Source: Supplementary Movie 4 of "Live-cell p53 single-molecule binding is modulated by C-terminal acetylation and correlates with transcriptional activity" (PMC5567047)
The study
The authors label a sparse subset of HaloTag-p53 molecules with a fluorescent dye, track them one by one in live human cancer cells, with or without DNA damage by ionizing radiation, and compare their behaviour with transcription of p53 target genes.

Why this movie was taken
It is the unirradiated wild-type example in a set of four comparing wild-type p53 with a mutant unable to bind specific DNA sites, each before and 2 h after 10 Gy irradiation. The cells are H1299 human lung carcinoma cells, which lack their own p53, stably expressing wild-type HaloTag-p53. The grey signal is HaloTag ligand (TMR) fluorescence, excited at 561 nm with inclined illumination and brief 5 ms exposures. One panel; the cyan outline is not explained in the text available. Acquired at 25 frames per second and displayed in real time; the printed clock runs from 0 to 12 s. No scale bar.

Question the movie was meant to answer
How do individual wild-type p53 molecules move, and do any stay in place and for how long, in cells that have not been irradiated?

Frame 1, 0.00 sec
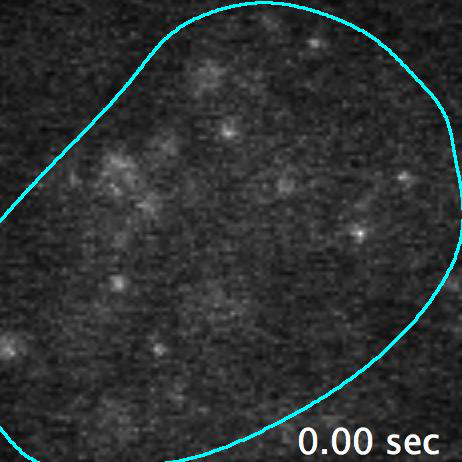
The system is a living H1299 nucleus, probably the region inside the outline, in which p53 molecules search the genome for their binding sites. p53 works mainly as a tetramer: its core domain recognises specific response elements, while its basic C-terminal tail holds DNA weakly whatever the sequence. From other work, a transcription factor like this alternates between diffusing through the nucleoplasm, brief nonspecific contacts with chromatin, and longer stops, some at target genes. Without damage, MDM2 normally keeps p53 scarce and restrained, although here the protein is stably expressed from a transgene. Only a sparse fraction carries TMR, so most p53 present is probably unseen, and a tetramer may carry just one dye.

At this instant roughly half a dozen labelled p53 molecules appear as compact spots scattered through the nucleus, with no obvious gathering at one site. Each stayed within about one spot's width during the 5 ms exposure, so they are bound or moving slowly, but a single frame cannot tell which. The broader hazy patches, such as those toward one nuclear edge in the close-up, are probably p53 that is out of focus or moving fast, or background fluorescence. The coming frames test which spots persist in place, and for how long.

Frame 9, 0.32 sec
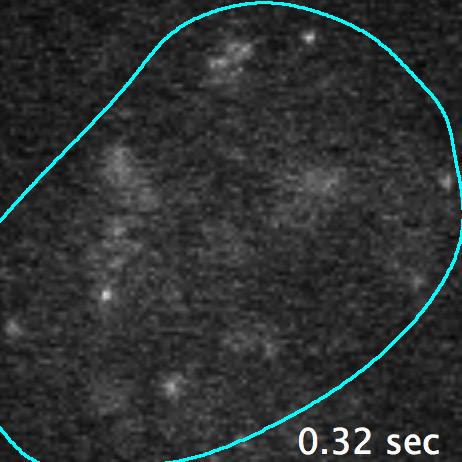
Most labelled p53 in this nucleus is exchanging quickly, while at least one molecule stays put, so mobile and apparently bound states coexist without irradiation. Near the top nuclear edge, a compact p53 spot persists throughout the 0.32 s, wandering by only about a spot's width. That is what chromatin-bound p53 would do as chromatin itself jiggles, though the movie cannot say whether the contact is a response element or nonspecific DNA.

Most other starting spots cannot be followed: the bright one toward the opposite side is gone by 0.04 s, and a sharp spot near the left edge is seen only at 0.04 and 0.08 s, about a spot width apart. Release and diffusion, often out of the thin focal layer, probably explain much of this, but dye bleaching or blinking could also end a spot. In the left half, p53 spots recur near one place with blurred signal between, so this could be one slow molecule or successive visitors. The haze above persists but keeps changing texture, probably mixing moving p53 with background.

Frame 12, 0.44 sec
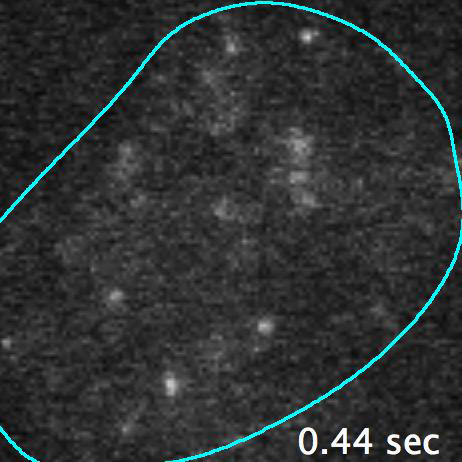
Several labelled p53 molecules now stay confined while others keep moving, so restrained p53 is not limited to one site in this unirradiated nucleus. The molecule near the top edge remains in place, now for 0.44 s. In the lower half, one spot on the left and another nearer the bottom edge also persist in every frame, wandering by about a spot's width or less. That fits binding to jiggling chromatin, though 0.12 s is too short to exclude slow, confined diffusion. A third lower molecule sharpens from faint signal at 0.36 s, then stays within one to two spot widths; probably it slowed, bound weakly or entered focus.

In the upper half, by contrast, p53 signal spreads, condenses and shifts between frames, including a new row of blurred patches by 0.44 s. This is probably freely diffusing p53, but identities cannot be linked across the 40 ms gaps. A spot at the right edge vanishes by 0.36 s, through movement or dye loss.

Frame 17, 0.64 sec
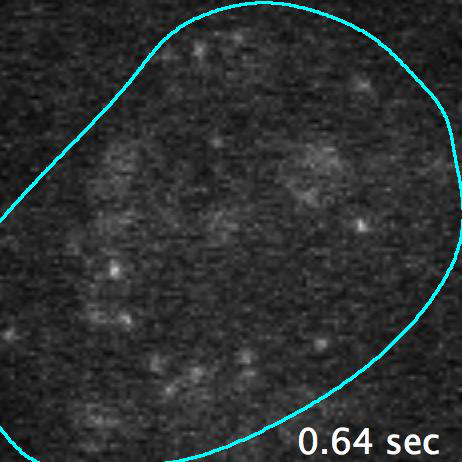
The longest-lived p53 contact so far appears to end, while other p53 molecules pause only briefly. The molecule near the top edge holds its place through 0.56 s and is missing at 0.60 and 0.64 s. That gives a visible stay of at least about 0.56 s, after which it probably left chromatin, although TMR bleaching or blinking would look the same.

The left-hand lower signal now shifts by more than two spot widths by 0.60 s, so my earlier reading of binding there is weakened in favour of slow diffusion, short hops or successive molecules. The p53 near the bottom edge also splits into several spots, probably as others enter, so identity is lost.

In the upper right, p53 condenses from blurred patches into a compact spot from 0.48 to 0.56 s, then only haze remains. This fits a brief, perhaps nonspecific, contact, but focus changes could contribute. Below it, another spot recurs nearby from 0.56 to 0.64 s, blurring at 0.60 s, a possible new pause.

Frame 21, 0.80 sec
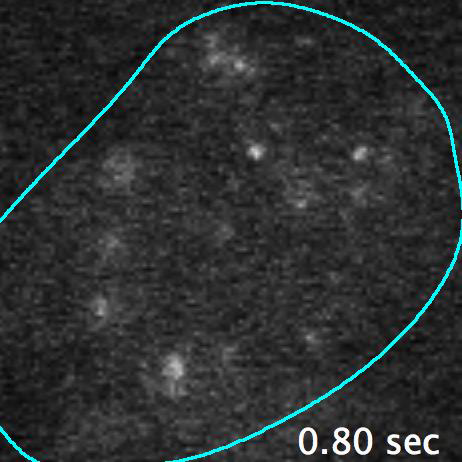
Unirradiated p53 is mostly making short pauses, with one site near the bottom edge as the likely exception. The right-hand molecule I flagged as a possible pause recurs in place until 0.72 s, about 0.16 s in all, blurring at 0.68 s. By 0.76 s it has left, and a spot nearly three widths away may be the same molecule moving on or a different one. Such short stops fit nonspecific DNA sampling, though the movie cannot identify the partner.

At 0.72 s almost no p53 is sharply focused. By 0.76 s several compact spots have appeared in the upper nucleus, probably as molecules slowed or entered focus. Two of these stay within a spot width to 0.80 s, too briefly to call bound, while another apparently shifts farther. Mid-nucleus, p53 haze condenses at 0.76 s, then fades.

Near the bottom edge, p53 alternates between separate spots, a smear and one broad spot, so several molecules are moving there. Yet one place among them, held since about 0.32 s, is occupied in almost every frame, which fits a bound molecule amid mobile neighbours or rapid revisits to one site. A lower-right spot also recurs within about one spot width throughout.

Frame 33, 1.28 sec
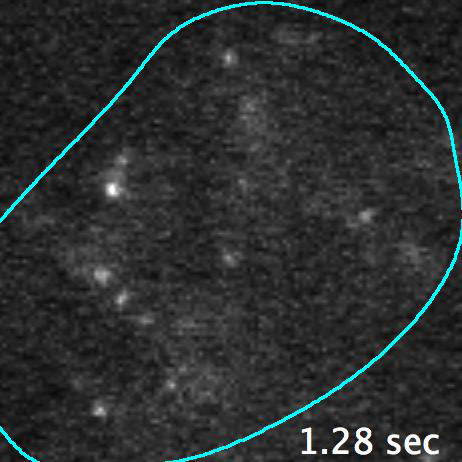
Several p53 molecules now stay confined for a few tenths of a second in this unirradiated nucleus, while others keep moving. On the right, a compact p53 spot near one position from 0.88 s barely moves from 0.96 to 1.20 s. By 1.28 s only a dimmer spot lies over a spot width away. This fits transient chromatin binding then release, though dye loss and a new arrival could look similar. Near the top edge, p53 recurs within about a spot width throughout, but close neighbours prevent calling it a single 0.48 s stay.

My lower-right candidate for confinement is gone at 0.88 s, with only faint blur there at 0.96 s. The two upper-nucleus spots also leave their sites by then. Conversely, p53 near the bottom edge holds one position from 1.04 to 1.28 s, so a bound molecule may lie among mobile ones.

On the left, a broad p53 patch at 1.12 s disperses, and three spots lie nearby at 1.28 s, probably from continued diffusion and slowing. Above them, one molecule stays near its position from 1.12 s and sharpens, perhaps a new contact.

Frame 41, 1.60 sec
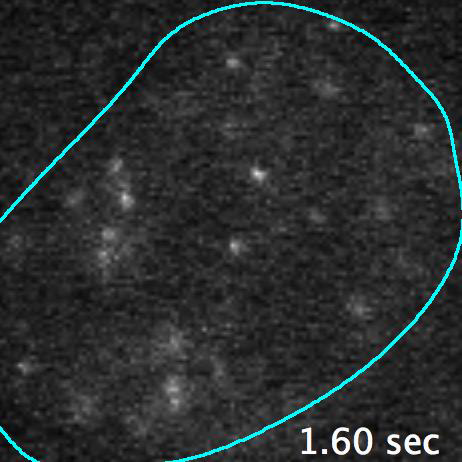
Unirradiated p53 shows its clearest simultaneous confinement yet, while neighbouring molecules keep exchanging. Near the top edge, one compact p53 spot stays within about a spot width throughout the 0.32 s. A second bright molecule beside it at 1.32 s is gone by 1.40 s, the sort of encounter that could swap identities. The mid-nuclear p53 also persists to 1.60 s, with faint frames around 1.40 s, but wanders by up to two spot widths, fitting slow, confined diffusion better than firm binding. Above it, another p53 appears by 1.48 s and is displaced roughly four spot widths by 1.60 s; if it is one molecule, it is moving slowly rather than stably bound.

On the left, the possible contact I flagged now looks like several close p53 molecules: the upper signal holds its site, while the lower shifts. The three spots below scatter and blur, supporting diffusion there. Near the bottom edge, p53 recurs at one site in changing shapes, so a stay and successive visitors remain indistinguishable.

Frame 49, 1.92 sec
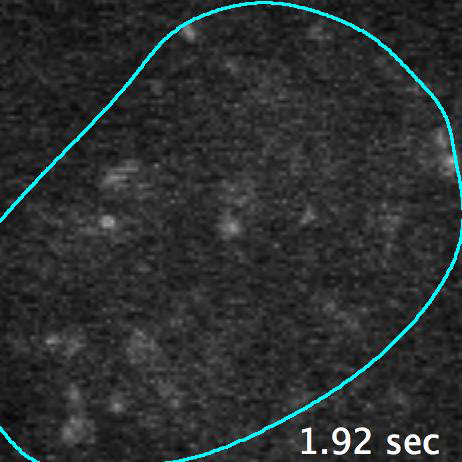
The restrained p53 population is partly turning over: some stays fade or end as a new one forms. Near the top edge, p53 holds its site sharply until 1.72 s, then dims, but a fainter compact spot remains in the same place through 1.92 s. A dimmer spot at an unchanged site fits bound p53 drifting slightly out of focus, or a weaker visitor taking its place, better than a clean departure. Near the bottom edge, the recurring p53 persists at 1.64 s but has sunk to faint signal by 1.72 s, through release, dye loss or defocus.

On the left, p53 brightens at 1.72 s, perhaps two molecules overlapping, blurs, then forms a compact spot that barely moves from 1.80 to 1.92 s, a possible new chromatin contact. The mid-nuclear p53 blurs and wanders over one to two spot widths, so I now favour slow, confined movement over firm binding there. In the lower nucleus, another p53 signal shifts gradually by one to two spot widths from 1.64 to 1.88 s, then only a diffuse patch lies farther along by 1.92 s, probably slow motion followed by faster diffusion.

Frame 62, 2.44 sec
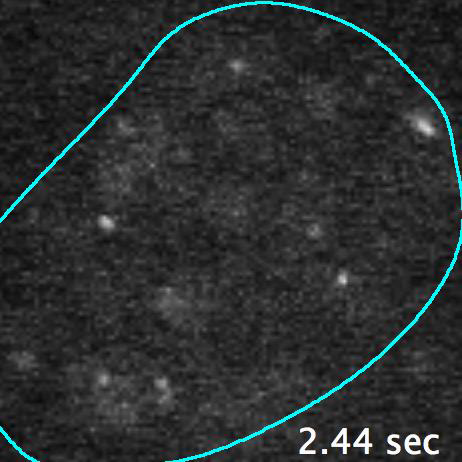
Unirradiated p53 now holds two sites for longer than any uncrowded stay before, one on the left and one at the top edge. The left-hand molecule that settled at 1.80 s stays within about half a spot width to 2.44 s, roughly 0.64 s. That supports my tentative reading of a chromatin contact, but a second bright p53 lies beside it from 2.16 to 2.24 s, so the two could have exchanged places. At the top edge, the dimmed p53 is still compact in the same place at 2.40 s, over a second after it settled there, unless a weaker visitor replaced the first. Just above the left-hand site, p53 condenses from a blur into a compact spot at 2.00 to 2.12 s and then leaves, so neighbouring molecules differ in how long they pause.

On the right, a p53 molecule sharpens by 2.16 s, shifts by about four spot widths, then holds still from 2.36 to 2.44 s. If it is one molecule, it was probably slowed before being captured, perhaps by weak DNA contacts. Nearer mid-nucleus on that side, a dimmer compact p53 starts to recur at one place from 2.20 s. In the lower nucleus, p53 recurs at two sites from 2.28 s while a third spot between them vanishes, probably new short pauses. The mid-nuclear p53 keeps reappearing within about two spot widths until 2.40 s, supporting slow, confined motion or repeated visits over firm binding.

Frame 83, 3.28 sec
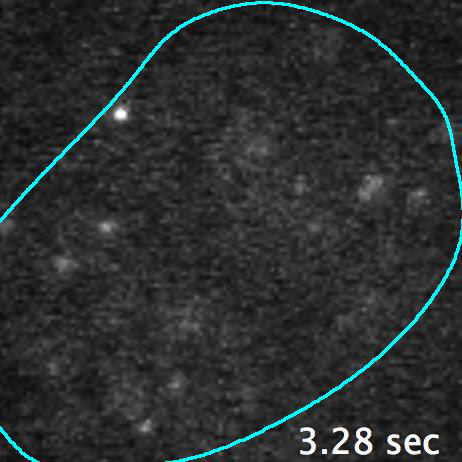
Unirradiated p53 now shows its longest candidate stay, while most other molecules keep exchanging. The left-hand molecule that settled at 1.80 s is present in every frame within about a spot width through 3.28 s, blurring but not leaving around 3.12 s. About 1.5 s at one site strengthens the chromatin-binding reading, because free p53 would have diffused away, although a swap with its neighbour around 2.2 s remains possible. The dimmer p53 toward the right also keeps its place in nearly every frame from 2.20 to 3.28 s, about 1.1 s, probably a bound molecule slightly out of focus. So long contacts do not require irradiation, though whether either is at a response element is unknown.

Farther right, the newly captured p53 holds until about 2.60 s, then is lost, and by 2.88 s a spot lies several widths away, consistent with release after about a quarter-second. Bright p53 spots in the upper left around 2.56 s and mid-nucleus around 3.00 s shift from frame to frame, so they are mobile. Near the bottom edge, p53 spots keep regrouping, but one place among them stays occupied to about 2.88 s, so mobile and restrained p53 probably mix there. A bright molecule newly visible by the upper-left edge at 3.28 s has yet to show whether it will stay.

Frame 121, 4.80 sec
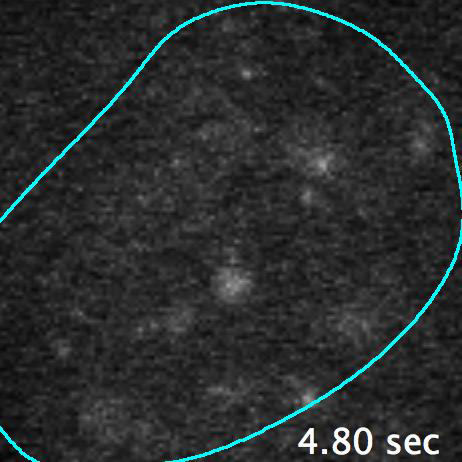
Unirradiated p53 now loses its longest candidate stay, while two new confined sites appear. The left-hand long-stayer is present in every frame to 3.96 s and only a trace remains by 4.04 s. That makes a stay of about 2.2 s, ended by release or dye loss. The dimmer p53 toward the right lasts in place until about 3.80 s, some 1.6 s in all, then shifts and weakens.

Near the top edge, a small p53 spot recurs in nearly every frame from 3.56 to 4.80 s while creeping by about two spot widths, fitting binding to moving chromatin or slow, confined diffusion. Mid-nucleus, compact p53 appears about 3.64 s and stays within about a spot width from 3.68 to 4.36 s, apart from a brief sideways excursion at 4.20 and 4.24 s. It then wanders by one to two widths to 4.64 s before a broad blur takes its place, so this p53 was probably captured for about 0.7 s and then freed, unless another molecule took over.

The bright p53 by the upper-left edge does not settle at first, shifting by up to two or three spot widths between frames until about 3.72 s. Bright p53 then remains in that region beyond 4.3 s, alternating between sharp and broad or ring-like, as a slow molecule or small cluster moving in and out of focus would. A dimmer neighbour beside it keeps its place from about 3.76 to 4.16 s. Below the top-edge site, another p53 spot spreads into haze between 3.80 and 4.28 s, probably becoming mobile or leaving focus.

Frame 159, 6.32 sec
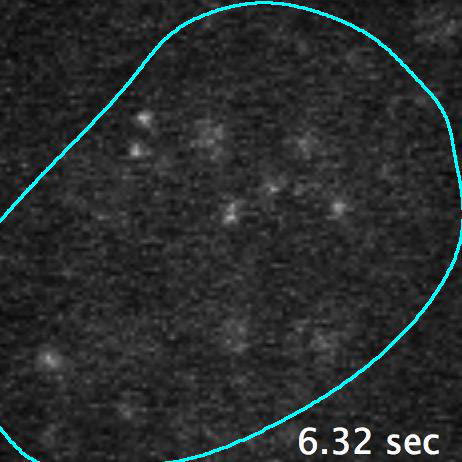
Unirradiated p53 loses the earlier stays but makes one very tight new one. Mid-nucleus, toward the lower left, a compact p53 appears at 4.92 s, keeps its position to within a fraction of a spot width in every frame to 5.52 s, and is gone at 5.56 s. This 0.6 s stay is the stillest p53 so far and strongly suggests chromatin binding, ended abruptly by release or dye loss. Near the top edge, the small p53 spot creeps farther and is missing by 5.00 s, ending an apparent stay of about 1.4 s.

Beside the tight stay, p53 keeps returning along a narrow mid-nuclear strip: compact from 5.04 to 5.12 s, again from 5.44 to 5.52 s, as two close spots around 5.80 s, and bright at 6.20 and 6.24 s. The positions shift by one to several spot widths, so mobile or successive molecules fit better than one bound molecule.

On the left, a bright p53 can be followed from about 5.24 s down along the nuclear edge, moving roughly one spot width per frame, and is far from its start by 5.56 s. If it is one molecule, it is diffusing slowly. A second bright signal at 5.56 s lies just outside the outline, so it may be cytoplasmic p53 or free dye, or the outline may not trace the nucleus exactly. By 6.32 s several compact p53 spots occupy the upper nucleus; only one, nearest the upper-left edge, lies within about a spot width of its 6.08 s counterpart.

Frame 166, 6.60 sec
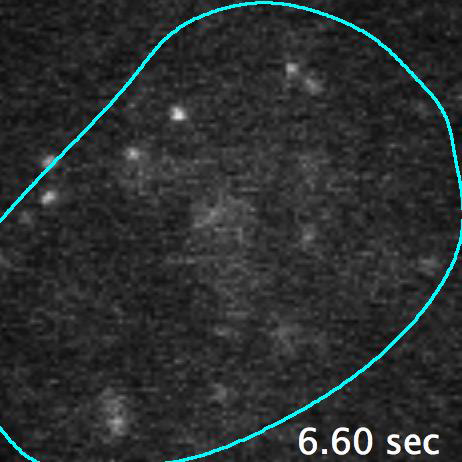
Unirradiated p53 keeps turning over quickly, with several short stays at new places. Near the top edge, p53 sharpens from a blur at 6.48 s and stays within about a spot width to 6.60 s, perhaps a new chromatin contact. On the right, another p53 recurs at one position from 6.32 to 6.56 s, then only haze remains, fitting a brief stay ended by release or dye loss.

The surviving upper-left candidate is less secure: its signal almost fades at 6.40 s and is offset at 6.48 s before compact p53 returns, so successive visitors are plausible. Beside it, p53 shifts gradually over about two spot widths from 6.52 to 6.60 s, suggesting slow movement.

Mid-nucleus, p53 is compact within haze at 6.52 s, but only haze remains by 6.60 s, supporting recurrent short visits there. Two bright molecules by the left edge appear displaced together between 6.56 and 6.60 s, though other spots do not follow. One now lies on the outline, so the outline may not trace the nucleus exactly.

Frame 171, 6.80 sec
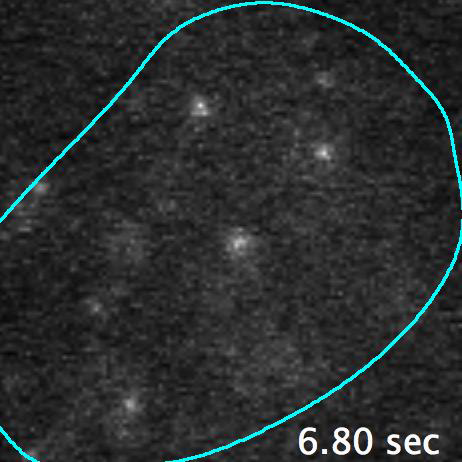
Unirradiated p53 is mostly in slow, interrupted motion here, with capture lasting only a tenth of a second or so. The upper-left p53 stays compact or slightly blurred but creeps sideways by about a spot width until 6.72 s, then jumps nearly two widths by 6.76 s. If it is one molecule, that argues against stable binding and fits weak, repeated chromatin contacts.

Mid-nucleus, p53 haze gathers from 6.64 s into a compact spot that holds within about a spot width until 6.76 s. By 6.80 s the nearest p53 lies about two widths away, close to a blurred neighbour seen at 6.72 s, so release and exchange are both possible. To the upper right, p53 similarly condenses from drifting haze by 6.80 s, probably slowing or entering focus.

The top-edge contact I flagged did not last: its site is empty by 6.68 s, while p53 beside it holds from 6.68 s and dims by 6.80 s. The left-edge pair blurs and is lost, apart from a brief bright spot at 6.76 s.

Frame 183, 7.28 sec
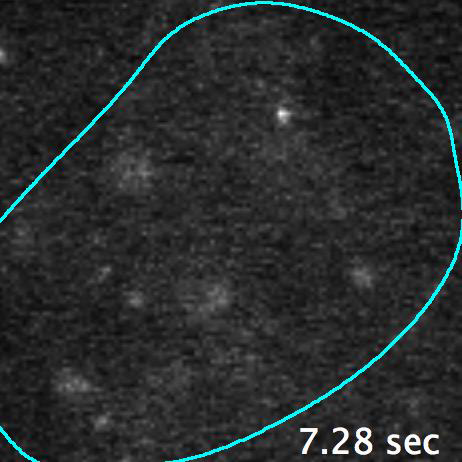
Unirradiated p53 shifts its short stays to new parts of the nucleus as the older molecules move off. The mid-nuclear p53 moves by about one to two spot widths per frame or two until 6.96 s, then compact p53 holds within a spot width to 7.08 s, blurring at 7.04 s, before only haze remains. That favours slow motion with weak, brief chromatin contacts over firm binding. The upper-left p53 also moves, by one to two widths per frame to 6.88 s, then is lost. The dimming top-edge p53 lasts until 6.88 s, a stay of about 0.2 s.

In the lower nucleus, p53 appears at 6.96 s and stays within about a spot width to 7.12 s, shifting and blurring by 7.20 s before it is lost by 7.28 s. A neighbour recurs from 7.04 to 7.20 s, and another p53 by the upper-left edge holds its site from 6.88 s, fading by 7.12 s. Transient binding fits these, though crowding below allows exchange. On the right, p53 recurs weakly near one place from 7.12 s and is still there at 7.28 s. The sharp new upper molecule is too recent to judge.

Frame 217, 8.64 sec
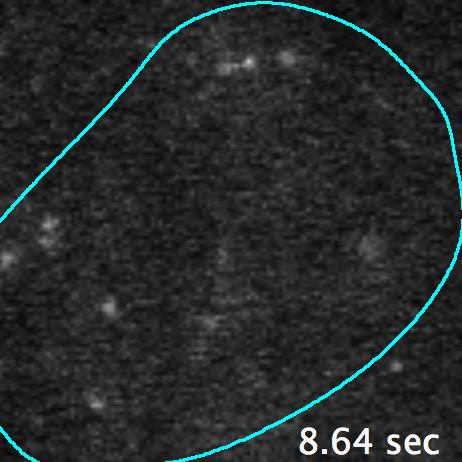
Unirradiated p53 shows another relatively long candidate stay while most molecules around it are exchanged. On the right, compact p53 is present in every frame from 7.40 to 8.52 s, over 1.1 s, before weakening by 8.56 s and blurring by 8.64 s. It first drifts by two to three spot widths and then, from about 7.72 s, stays within roughly a spot width for 0.8 s. That fits slow p53 captured by chromatin, then released or lost from focus. The frame-to-frame continuity makes one molecule likely, and it may be the weaker right-hand p53 already seen at 7.28 s.

The sharp upper molecule did not stay: it is missing from its site by 7.36 s. Below it, p53 recurs in almost every frame from 7.44 to 7.88 s while wandering by up to two spot widths, then gives way to haze, fitting weak or repeated contacts. In the lower left, another p53 can be followed from about 7.48 to 8.00 s, drifting gradually by a few spot widths, probably slow or weakly bound. In the mid-nuclear haze, p53 is compact from 7.64 to 7.72 s, and a compact spot moves through it between 7.92 and 8.24 s, again fitting passage and brief visits rather than binding. Three p53 spots near the top edge at 8.64 s are too new to judge.

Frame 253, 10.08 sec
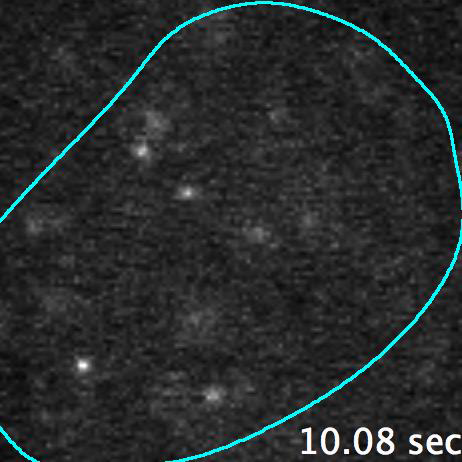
Unirradiated p53 mostly turns over here, but a lower-left molecule starts a stay that survives a short gap. It appears at 9.60 s, holds its place to 9.72 s, fades at 9.76 s and is undetected at 9.80 and 9.84 s, then returns at 9.88 s within a fraction of a spot width and stays in every frame to 10.08 s. So brief and precise a return favours a blinking dye on bound p53, or a short excursion from focus, over a chance second visitor; rapid rebinding is also possible.

The three top-edge spots do not stay: by 8.88 s only one p53 spot remains there, lying between the former sites. In the lower mid-nucleus, p53 recurs near one position from 9.12 to 9.36 s, then gives way to haze. On the left, another holds within about a spot width from 9.24 to 9.44 s and is gone at 9.48 s. Both fit short chromatin contacts. Near the upper-right edge, p53 shifts by about a spot width per frame from 9.60 to 9.92 s, then fades; if it is one molecule, it is slow rather than firmly bound. Near the lower-left edge, several p53 spots come and go between 9.60 and 9.96 s, too crowded to follow singly. A bright mid-nuclear p53 at 9.60 s does not stay.

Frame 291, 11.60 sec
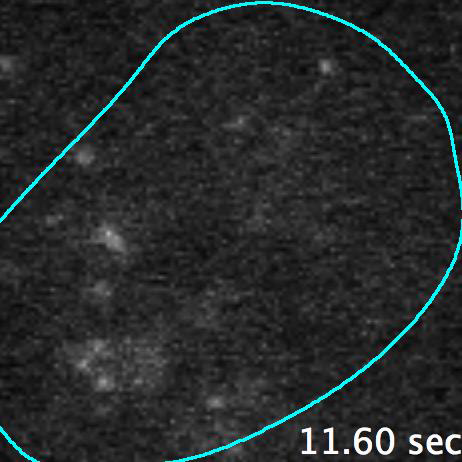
Unirradiated p53 now shows a second stay of about two seconds, while most molecules still turn over. The lower-left p53 is present in every frame from 10.08 to 11.60 s except 10.20 s, holding within about half a spot width while its brightness fluctuates; at 11.60 s it is weak among new spots and haze. A single dark frame followed by return to the same place again points to blinking, or a brief loss of focus, on p53 bound at one chromatin site. Counted from 9.60 s, occupancy reaches 2 s. Close neighbours, as at 10.52 and 11.20 s, still allow exchange.

In the lower mid-nucleus, another p53 stays within about one to one and a half spot widths from 10.36 to about 11.40 s, compact at first, occasionally doubled, and blurred from about 11.1 s. About 1 s in place fits slow or bound p53, though two or three other p53 spots line up close to it around 10.4 to 10.8 s, so successive molecules could share the area. Below it, p53 recurs nearby from 10.60 to 11.08 s before only haze remains, probably release. The upper-left molecules are displaced by 10.32 s and gone by 10.60 s, consistent with mobility.

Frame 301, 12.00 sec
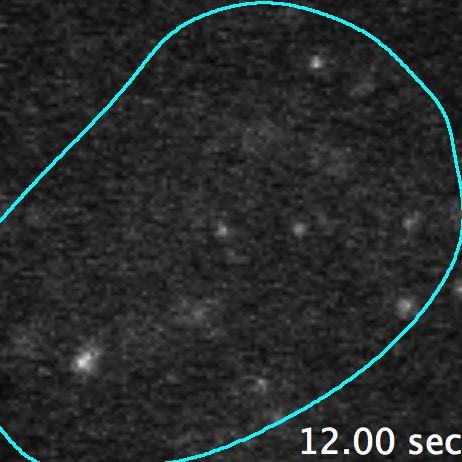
Unirradiated p53 extends its second long-lived candidate stay to the end of the movie, while molecules elsewhere keep exchanging. The lower-left p53 emerges from the haze by 11.68 s and holds within about half a spot width to 12.00 s. If this is the site occupied from 9.60 s, occupancy reaches about 2.4 s and has not visibly ended, so 2.4 s would be a minimum. Chromatin binding is likely, but a second p53 repeatedly lies only about a spot width away and could have exchanged places. Another neighbour recurs within about a spot width from 11.68 to 11.92 s, then is lost, fitting a short contact.

Higher on the left, bright p53 spreads into blurs by 11.72 s and fades by 11.80 s, probably becoming mobile. A sharp upper-nucleus molecule at 11.80 s is gone by 11.88 s, and several compact spots at 12.00 s cannot be judged. Without irradiation, then, mobile and briefly paused p53 coexists with rarer candidate stays of about two seconds, whose DNA targets remain unknown.

